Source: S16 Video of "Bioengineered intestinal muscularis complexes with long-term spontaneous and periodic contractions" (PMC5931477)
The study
The authors culture cells isolated from the intestinal smooth muscle layers of 3 to 7-day-old mice in a serum-free "muscularis medium" and test, with drugs, which cell types influence contractile activity.

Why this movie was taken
It is part of the tests of neural signalling. DMPP (10 µM) is a nicotinic acetylcholine receptor agonist, hexamethonium (300 µM) an antagonist of these receptors, and L-NAME (100 µM) blocks nitric oxide synthesis. Non-GFP cells at day 28, phase contrast, no fluorescent marker, 40x, room temperature. One panel, three conditions in sequence, each before then after drug (movie time): DMPP, 0:00-0:17 and 0:17-0:35; DMPP with hexamethonium added simultaneously, 0:35-0:52 and 0:52-1:09; DMPP after 3 min L-NAME pretreatment, 1:09-1:27 and 1:27-1:44. Printed labels name the condition; arrows mark the cell cluster measured. Playback is 2x; the gaps between clips are not stated. No scale bar is given; the field is about 3.7 mm².

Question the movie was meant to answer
Does the movement of the cell clusters change after DMPP, and does any change differ with hexamethonium or L-NAME?

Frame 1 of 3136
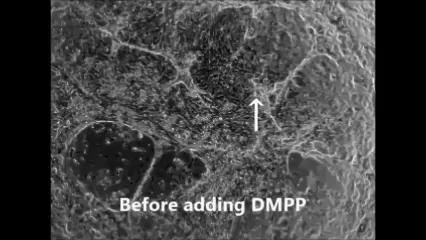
After 28 days, cells from the mouse intestinal muscle coat have rebuilt a connected, mechanically coupled tissue. Such cultures normally mix smooth muscle, interstitial cells of Cajal (ICC), enteric neurons and glia, though unlabelled phase contrast cannot tell them apart here. Cords run across a dense sheet and meet at thicker nodes, one of them the arrowed cluster, whose movement will serve as the contraction readout. Streaks of aligned, elongated cells between the cords are probably smooth muscle. The sheet has drawn back from sparsely populated gaps with smooth, concave edges, and a straight strand spans one of them, which suggests resting tension, so a local contraction could tug on distant parts.

In intact gut, ICC pace smooth muscle through slow waves, and calcium entry drives actin-myosin shortening. Enteric neurons adjust this, exciting muscle with acetylcholine and tachykinins and inhibiting it with nitric oxide and purines. DMPP should act mainly on the neurons' nicotinic receptors, so a response would imply functional neuron-to-muscle signalling, and its direction would show which output dominates. Hexamethonium tests the receptor; L-NAME tests the nitric oxide contribution.

The culture is now at its pre-drug baseline; a single frame cannot show whether, or how fast, it is contracting.

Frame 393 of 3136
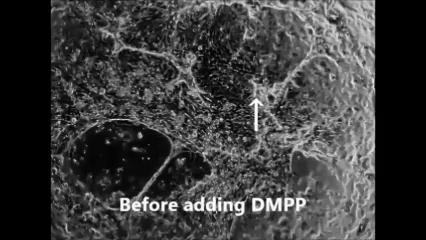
The cultured muscle is contracting spontaneously and repeatedly before any drug. The node where the strand joins the sheet is pulled toward the sheet's centre and springs back about ten times in 26 seconds of real time, roughly 22 contractions per minute. The far edge of the neighbouring gap shifts with it, while particles lying in the gap stay put, so the tissue is moving rather than the stage. This supports the earlier inference of mechanical coupling: muscle within the sheet probably shortens and tugs on the strand, then elastic tension restores it, though contraction on the opposite side could contribute.

The early releases are deep and uneven. Later ones are shallower, so the node stays mostly drawn in; tone has probably risen under the beats. The branched cord between the arrow and the far edge of the sheet is pulled at its own slower pace, about 15 per minute and not locked to the sheet, so this patch probably holds at least two pacing regions. The arrowed cluster moves much less than either.

Such activity needs no added nicotinic stimulation. ICC pacemaking or the muscle's own excitability probably drives it, but ongoing neural input is not excluded. DMPP will therefore act on an already active tissue, where either excitation or inhibition could show.

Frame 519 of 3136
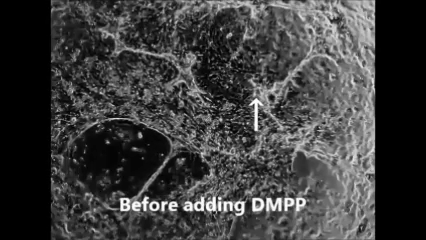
The cultured muscle contracts repeatedly as a coupled sheet, with the main shortening apparently between the two gaps. The strand node moves inward as the nearest edge of the opposite gap also moves inward, with a slight offset in time, and both then move apart. This strengthens the case for contraction within the sheet over a pull from one outer side. Starting contracted, the tissue relaxes and is drawn in again three times, ending near its starting position. Releases stay shallow compared with the deep ones earlier in the baseline, so the sheet is probably holding some tone between beats.

The arrowed cluster takes part more clearly than its small displacement suggests: it is compact when the sheet is drawn in and spreads when the sheet relaxes. It could be contracting itself or being passively deformed.

Three returns in about 8 seconds of real time, roughly 2.8 seconds apart, keep the rate near 22 per minute. Such repetition fits ICC slow waves synchronizing smooth muscle, but myogenic or neural drive remains possible.

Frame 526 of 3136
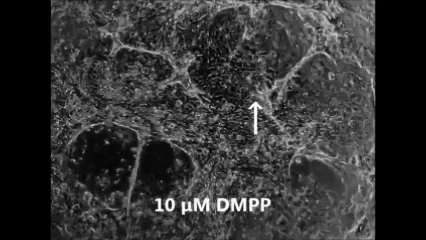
The culture is now in DMPP, and the muscle beside the strand is caught in a released state. The strand node sits far outward from the sheet's centre, whereas it was drawn in just before. The drug was added during an unrecorded pause between clips, so this is a comparison of two states, not a relaxation seen happening. The near edge of the opposite gap has not moved outward to match, unlike in baseline releases, so tension may be distributed differently, or the sheet may have settled anew during the pause.

Within the DMPP clip, the node, gap edges and arrowed cluster hold still for about a third of a second of real time. That is too short to call inhibition, because a tissue beating near 20 per minute also rests between contractions. If nicotinic activation recruits mainly inhibitory neurons, for example nitrergic ones, this quiet should outlast several baseline cycles; cholinergic excitation should instead bring faster or stronger contractions.

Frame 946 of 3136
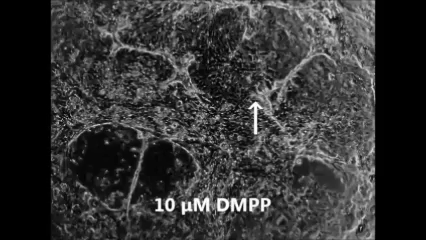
In DMPP, the muscle's large rhythmic contractions have stopped. Across about 28 seconds of real time, long enough for roughly ten baseline cycles at 22 per minute, the strand node and the sheet between the gaps show no repeated pull and release, and the arrowed cluster keeps nearly the same shape. The quiet favours inhibition over cholinergic excitation.

The patch is not completely silent. The branched cord on the far side from the arrow makes two brief shifts, about 10 seconds apart, its outer branch point moving outward and the first shift settling back within a few seconds. At baseline it moved about every 4 seconds, so this slower-pacing region has probably been slowed and weakened rather than stopped outright.

The sheet also creeps. The node moves slowly toward the sheet, with small steps around the times of the cord's shifts, while the nearest edge of the opposite gap moves away from the sheet's centre. Because both shift the same way, this looks like slow tension redistribution rather than shortening between the gaps; uneven tone or settling after drug addition could cause it.

Probably DMPP excites neurons whose dominant output is inhibitory, with nitric oxide or purines damping ICC pacing or muscle calcium entry. Handling or the solution change could also quiet the tissue, so hexamethonium must test receptor dependence and L-NAME the nitric oxide share.

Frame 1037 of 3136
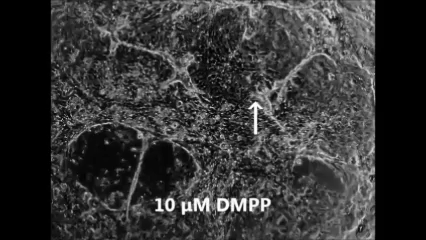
The sheet's large rhythmic contractions stay absent for about another 6 seconds of real time, roughly two baseline cycles. The strand node, both gap edges and the arrowed cluster hold nearly constant positions, and the slow creep across the sheet has largely halted. Near the end of the DMPP clip, the quiet has therefore lasted through the recording in the sheet, which again favours sustained inhibition over cholinergic excitation.

The branched cord away from the arrow breaks through with a local contraction. The junction at its end nearer the arrowed cluster is pulled inward early in the interval, straightening the cord, and returns almost fully within about 3 seconds. The branch point at the cord's other end then shifts outward, eases and shifts again at the end. Because the junction springs back, this is a beat rather than a lasting change of tension, and the successive movement of the two ends suggests separate active sites or delayed spread between them.

This cord beat at its own slower pace before the drug, so its pacing region probably escapes DMPP's inhibition now and then while the sheet does not. Sparse innervation or weaker coupling there could explain the difference. Whether the inhibition needs nicotinic receptors or nitric oxide remains untested.

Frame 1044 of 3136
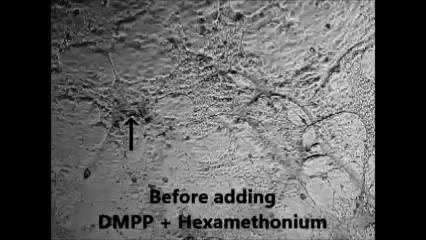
A different patch of cultured muscularis is now at its own pre-drug baseline, so the change in architecture is not a response to DMPP; whether it comes from the same dish is not stated. Here too the cells have gathered into a tensioned network: cords converge on the arrowed cluster, while arched, taut borders frame rounded, thinner areas on the far side of the field. A contraction at one node could therefore be transmitted along the cords, but this brief view cannot show whether the tissue is beating.

This test should separate receptor action from handling. If the earlier quiet came from nicotinic activation of inhibitory neurons, hexamethonium should block that step and the rhythm should largely continue. If the solution change alone silenced the tissue, it should stop again. Hexamethonium could also remove any ongoing nicotinic transmission between neurons, so each response must be judged against this field's own baseline.

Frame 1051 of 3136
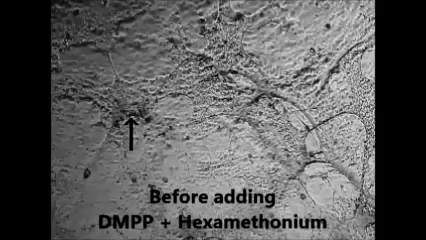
The muscle network around the rounded, thin areas is moving before any drug, so this second patch is mechanically active too. Within about half a second of real time, the cord junction and the arched border of the lower thin area shift together away from the central node, the arch flattens, and the cord linking that node to the junction straightens. The node itself and the top of the neighbouring arch barely move, so this is local deformation of the tissue rather than stage drift.

Probably muscle beside the thin areas has just shortened, pulling the cord straight and the arch flat; the rapid onset suits an active contraction. Recoil after relaxation on the node side could pull the same way, and one displacement cannot fully separate these. The arrowed cluster stays almost still, so the movement either is not transmitted that far or has not reached it yet.

One displacement without a return does not establish a rhythm; repeats are needed before this baseline can be compared with the drug.

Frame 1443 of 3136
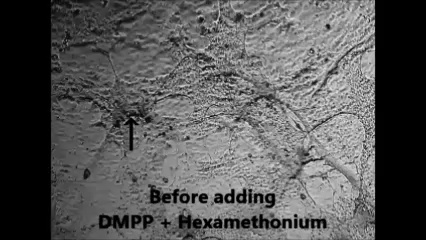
The second patch goes from near quiet to a regular beat before any drug. For about the first 13 seconds of real time the central node and its cord stay relaxed, apart from one weak local pull at the lower arched border. The node then begins to contract strongly and keeps a steady rhythm of about 24 per minute to the end of the interval. With each beat the node condenses and darkens, the cord straightens, and the opening between cord and neighbouring sheet narrows; in between, the cord bows again.

Straightening accompanies node compaction, so it marks the shortening phase, and bowing marks release. The opening reopens between beats, so the beat does not rest on a large rise in tone. The arrowed cluster moves only slightly, but in time with the node.

The sudden onset without stimulation matters for the drug test, because this tissue can pause for many seconds on its own. The early activity at the lower arch without the node also suggests more than one active site. Once it starts, the regular rhythm suits slow-wave pacing by ICC; intermittent coupling to that pacemaker or neural modulation could explain the pause.

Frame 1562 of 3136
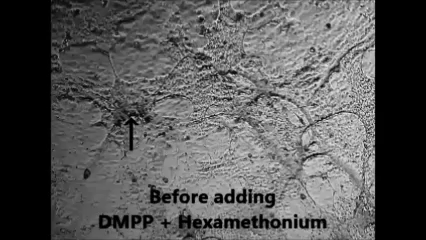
The second patch is still beating at first but its rhythm weakens and pauses as the baseline ends. Over about 8 seconds of real time, the cord beside the thin areas starts straight, bows, straightens, bows again, straightens partly and then stays bowed for about the last 3 seconds. The three straightenings come roughly 2.6 seconds apart, near 23 per minute and close to the first patch's rate. The next beat, due before the clip ends, does not appear. That rhythm is compatible with ICC slow-wave pacing, but myogenic or neural drive could produce it too.

As the cord bows, the neighbouring sheet edge draws back, the opening widens and the lower arch becomes rounder, all of which fits release of tension after the node relaxes. The weaker last beat and the pause repeat the intermittent behaviour seen earlier in this baseline. Fading coupling between pacemaker and muscle, or a burst pattern shaped by enteric neurons, could produce it.

The arrowed cluster shifts little, but it follows the rhythm, suggesting some coupling that far. A pause of a few seconds after drug addition would therefore not by itself show inhibition.

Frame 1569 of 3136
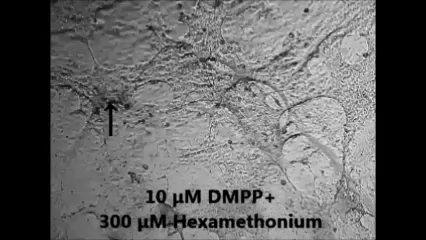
The second patch is now in DMPP plus hexamethonium, and its tissue network has come through the drug addition intact. The whole view is displaced between clips, loose particles included, so most of the apparent shift is repositioning rather than contraction. Relative to nearby particles, the lower arched border sits somewhat nearer the central node, leaving a taller, rounder thin area beneath it, while the upper arch and the arrowed cluster hold nearly the same relations. The cord is bowed and its opening wide. This is the released phase of the baseline beat, taken a little further, so the muscle is probably at rest between contractions. Its tension may also have settled anew during the unrecorded pause, when fluid movement could have tugged on it.

The new clip has run for only about a quarter of a second of real time, far less than one baseline cycle, so stillness now says nothing about the block. If the DMPP quiet needed nicotinic receptors, the roughly 2.6-second rhythm should persist here, allowing for the pauses this patch already showed.

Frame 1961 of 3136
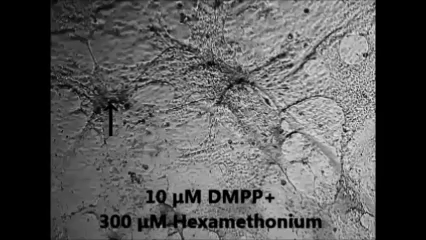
The muscle keeps contracting in DMPP plus hexamethonium, unlike the first patch's sheet in DMPP alone. Over about 26 seconds of real time, the central node condenses and darkens eight times, each time straightening the cord and narrowing its opening. The first beats are weak and irregular: the tissue is still for about 4 seconds, makes three contractions of uneven strength, then pauses for over 5 seconds. From mid-interval the node settles into a steady rhythm near 21 per minute and the contractions strengthen. In the last, surrounding streaks converge on the node and the opening is only a slit.

The pauses need not be drug effects, because this patch also paused at baseline. Once regular, the beat is at least as large as before and only slightly slower than about 24 per minute. The arrowed cluster keeps moving a little with it.

Hexamethonium probably prevents DMPP from opening neuronal nicotinic receptors, so the inhibitory output is not recruited and the intrinsic pacing, possibly from ICC, continues. Survival of the beat after drug addition also weakens handling as the cause of the earlier quiet, although the slow start could reflect brief disturbance. The patches differ, which still limits the comparison.

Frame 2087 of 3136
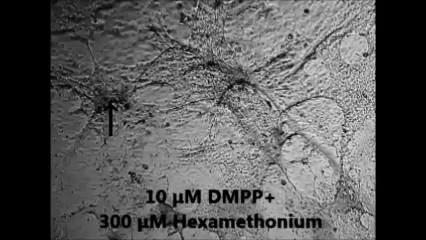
The muscle keeps beating in DMPP plus hexamethonium, as regular cycles. Over about 8 seconds of real time, the central node loosens and condenses three times; with each condensation the cord straightens and its opening narrows, so this is the shortening phase. The cycles are about 2.8 seconds apart, near 21 per minute, slightly slower than this patch's best baseline rhythm of about 24. The contractions are as strong as any before the drug, so neither arrest nor marked weakening is evident.

The node is not the only active site. Partway through, the small cluster between the two thin areas tightens and draws the cord junction and lower arch toward it, then stays tight for roughly a second while the node loosens before easing again. Probably several muscle groups contract with imperfect synchrony, perhaps paced by separate ICC groups. The arrowed cluster moves little, though its small movement keeps the same rhythm.

This persistence fits nicotinic block preventing DMPP's inhibition, though this patch was never shown to respond to DMPP alone.

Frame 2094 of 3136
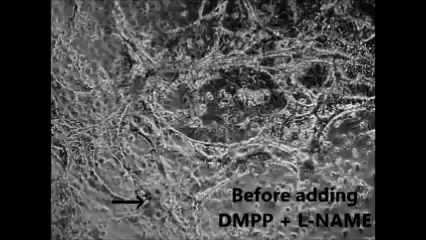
A third patch of cultured muscularis is now at its own pre-drug baseline, so its different architecture is not a response to DMPP or hexamethonium; the brighter outlines are probably optical. Its cells have also pulled into cords meeting at dense nodes, with smooth, curved borders around thinner areas, consistent with resting tension. The arrowed cluster is small and lies among finer strands, away from the thickest cords, so it may report only part of the tissue's activity. This single view cannot show whether the patch is beating.

The next test concerns the output downstream of the nicotinic receptors. Nitric oxide from inhibitory neurons normally raises cGMP in ICC and smooth muscle, lowering excitability and calcium sensitivity. If this pathway caused the DMPP quiet, contractions should continue after L-NAME, or even strengthen if cholinergic excitation is unmasked. Continued quiet would instead suggest purines, another inhibitory transmitter, or incomplete synthase block. L-NAME could also remove tonic nitric oxide, altering the beat independently of DMPP.

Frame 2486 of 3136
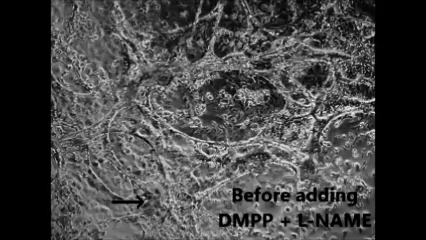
The third patch contracts spontaneously and very regularly before any drug, so the L-NAME test starts from an active tissue. Over about 26 seconds of real time it makes ten contractions of similar size, close to 24 per minute. The band along the upper margin of the large central thin area condenses, and its outer edge pulls away from the neighbouring cells, opening a dark gap at the cord junction that closes and reopens with the beat. Loose cells inside the thin area stay put, so this is tissue movement.

Strands beyond the arrowed cluster also converge on a node with each cycle, and the arched cord is drawn along at the same rate. Several muscle groups therefore share one rhythm, either paced together, possibly by coupled ICC, or linked by tension. The arrowed cluster makes only small movements, but they follow the same beat, so it reports the rhythm while understating its strength.

The wide gap at the end of the interval is a beat caught near its peak rather than a clearly stronger contraction. This steady baseline, unlike the intermittent second patch, makes a change of rate or strength after the drugs easier to detect.

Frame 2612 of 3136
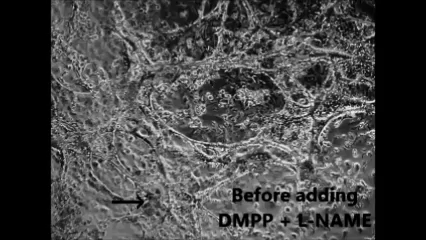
The third patch keeps a steady, shared rhythm as its baseline ends. Over about 8 seconds of real time, the small opening within the band above the central thin area goes from compact to elongated and back three times, as muscle in the band shortens and relaxes, though which shape marks contraction is unclear. The strands beyond the arrowed cluster converge and loosen at the same rate, and the cord junction and arched cord move with them, all near 24 per minute.

The regions do not peak at exactly the same instant. Their small offsets, a few tenths of a second at most, stay nearly constant from beat to beat, so one region can look drawn in while another is already loosening. Delayed spread of one excitation, probably through coupled ICC and muscle, fits this better than independent pacemakers; passive lag in the cords could add to it. The junction's movement stays about as large as before, so there is no clear sign that strength varies between beats.

The arrowed cluster changes only slightly, in time with the rest. L-NAME and DMPP will therefore be tested against a regular, coordinated rhythm, and a slower or smaller beat should stand out.

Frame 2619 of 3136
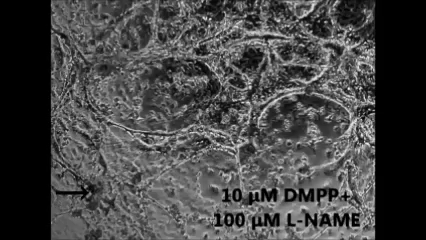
The third patch is now in DMPP after L-NAME pretreatment, and its muscle network has kept its architecture. The field has been repositioned between clips, but relative to one another the central thin area, the paired cords beneath it and the arched border keep nearly the same shape and spacing. So neither drug has caused gross collapse or sustained contraction of this network. The arrowed cluster looks darker and broader, perhaps from changed tone, though a focus shift could do the same. Loose cells and cords lie in an undisturbed arrangement, with no sign that drug addition has detached the tissue.

Well under half a second of real time in this clip cannot show whether the beat survives. No clip shows L-NAME alone, so continued beating would fit nitric oxide mediating DMPP's inhibition, but could also reflect loss of tonic nitric oxide.

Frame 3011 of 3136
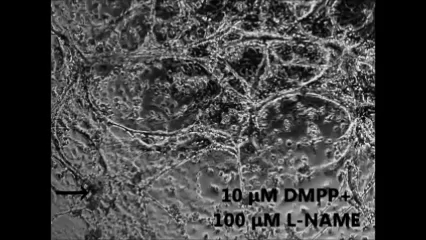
The third patch's muscle goes on beating in DMPP after L-NAME, but more weakly and somewhat more slowly. Over about 26 seconds of real time, the upper band, the strands near the arrowed cluster and the cluster itself move together about every 3.1 seconds, near 19 per minute against 24 at baseline. Where the baseline beat was strongest, movement is only about a quarter as large, though it grows through the interval. The arrowed cluster, which moved little before, keeps movements of nearly its baseline size, while loose cells stay put.

A one-way tightening is added to the beat. Just after mid-interval, within about 3 seconds, the small loop beside the central thin area stretches into a narrow V whose tip draws toward the inner end of the arched cord, until strands converge on a new compact node there. It does not spring back. Muscle around the node may be developing sustained tone, or a cord may have lost adhesion and been pulled across.

A beat that survives DMPP here fits nitric oxide carrying part of the inhibition. Its smaller size and slower rate leave room for purinergic or other inhibition. Nitric oxide blockade could also raise tone: in mouse proximal colon, blocking nitric oxide synthesis increased tone and contraction, partly reversed by atropine (PMC10741935).

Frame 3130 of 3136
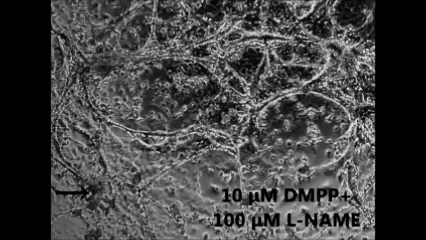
The third patch keeps beating to the end of the DMPP and L-NAME clip. Over about 8 seconds of real time, the band above the central thin area, the strands and the arrowed cluster shift back and forth together, still about every 3 seconds, near 19 per minute. These contractions are larger than at the start of the clip but well below baseline strength. Loose cells below the band stay put, so the muscle is moving rather than the fluid or stage.

The compact node beside the arched cord and the V leading to it hold their places without springing back, so the earlier tightening now looks like sustained tone or lasting remodelling added to the beat, rather than a slow beat itself.

A regular rhythm in DMPP fits a nitric oxide contribution to its inhibition, since the first patch's sheet lost its rhythm altogether. The rescue looks partial and weaker than with hexamethonium, where contractions regained full size. Residual purinergic inhibition could account for the shortfall, and the growing strength could mean that inhibition is wearing off. Loss of tonic nitric oxide or patch differences could also explain the pattern. The arrowed cluster's movements are small, but rhythmic and close to their own baseline size.

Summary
Muscle cells grown from the mouse intestinal wall form a tensioned network of cords and nodes that beats without added stimulation, about 22-24 times per minute at room temperature. ICC slow waves may pace it, with enteric neurons modulating it, but unlabelled phase contrast identifies neither.

- First patch: the sheet pulled in and released (0:00-0:17) about 22 times per minute, while a branched cord beat separately at about 15. In DMPP (0:17-0:35) the sheet stopped in a released state and crept slowly; only the cord still made a few isolated local movements.
- Second patch: at baseline (0:35-0:52) it was almost quiet for about 13 seconds of real time, then beat about 24 times per minute and paused briefly at the end. In DMPP plus hexamethonium (0:52-1:09) it started irregularly, then beat at full strength about 21 times per minute.
- Third patch: it beat regularly and in a coordinated way at baseline (1:09-1:27), about 24 times per minute. In DMPP after L-NAME (1:27-1:44) it kept a regular beat near 19 per minute, at about a quarter of the size where it had been strongest, growing through the clip. Part of the network also tightened without springing back.

Probably DMPP excites neurons whose dominant output is inhibitory, partly through nitric oxide.

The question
Yes, in these samples. After DMPP alone, rhythmic movement in the most active tissue falls about tenfold (frames 1-519 against 526-1037), and the arrowed cluster's small area changes fall by a similar factor. With hexamethonium, tissue movement is preserved once the rhythm settles (1051-1562 against 1569-2087) and the cluster keeps most of its movement, which fits a requirement for nicotinic receptors. After L-NAME, the cluster keeps nearly its baseline movement while the wider tissue beats more weakly and slowly (2094-2612 against 2619-3130). Nitric oxide therefore probably carries part of the inhibition, with another transmitter possible.

Companion recordings of these cultures help. The beat continues in 10 µM TTX, so adding solution need not stop it and nerve spikes are probably not its driver. It stops with the nitric oxide donor SNP, so nitric oxide can be enough to silence it. Niflumic acid also stops it, compatible with ICC chloride-channel pacing but not specific to it. In intact mouse intestine, too, myogenic contractions at slow-wave frequency survive TTX and block of nitric oxide synthesis (PMC7817771).

Each test here used a different-looking patch, and no clip shows vehicle, L-NAME alone or washout. The second patch paused spontaneously, so short silences are weak evidence. Replicates must decide.

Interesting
1. One-way tightening after L-NAME plus DMPP (within 2619-3011, held at 3130). Loss of nitric oxide may unmask cholinergic tone; in mouse proximal colon, blocking its synthesis raised tone and contraction, and atropine reduced the response (PMC10741935). Alternatively, a cord detached and was pulled across. The movement is clear; its cause is uncertain. Compare L-NAME alone, add atropine, and test reversal with a nitric oxide donor, alongside calcium imaging.

2. Separate rhythms in one patch (1-519, 526-1037). The sheet and the branched cord beat at different rates, and only the cord still moved in DMPP. In the second patch, too, a small cluster contracted apart from the main node (2087), whereas the third patch kept one rhythm with short fixed delays. Several pacemaker groups may be coupled to different degrees and innervated unevenly. I am fairly confident in the separate rhythms, but not in an ICC origin. Image calcium in Kit-labelled ICC and muscle, then block gap junctions or ICC chloride channels.

3. Rhythm and resting tension may separate (526-1037). In DMPP the sheet's beat was absent, yet the strand stayed straight and the sheet crept. Inhibition may suppress phasic contraction while leaving tone or passive elasticity. My confidence is low to moderate. Cut a strand with a laser and compare recoil with and without DMPP and a myosin inhibitor.

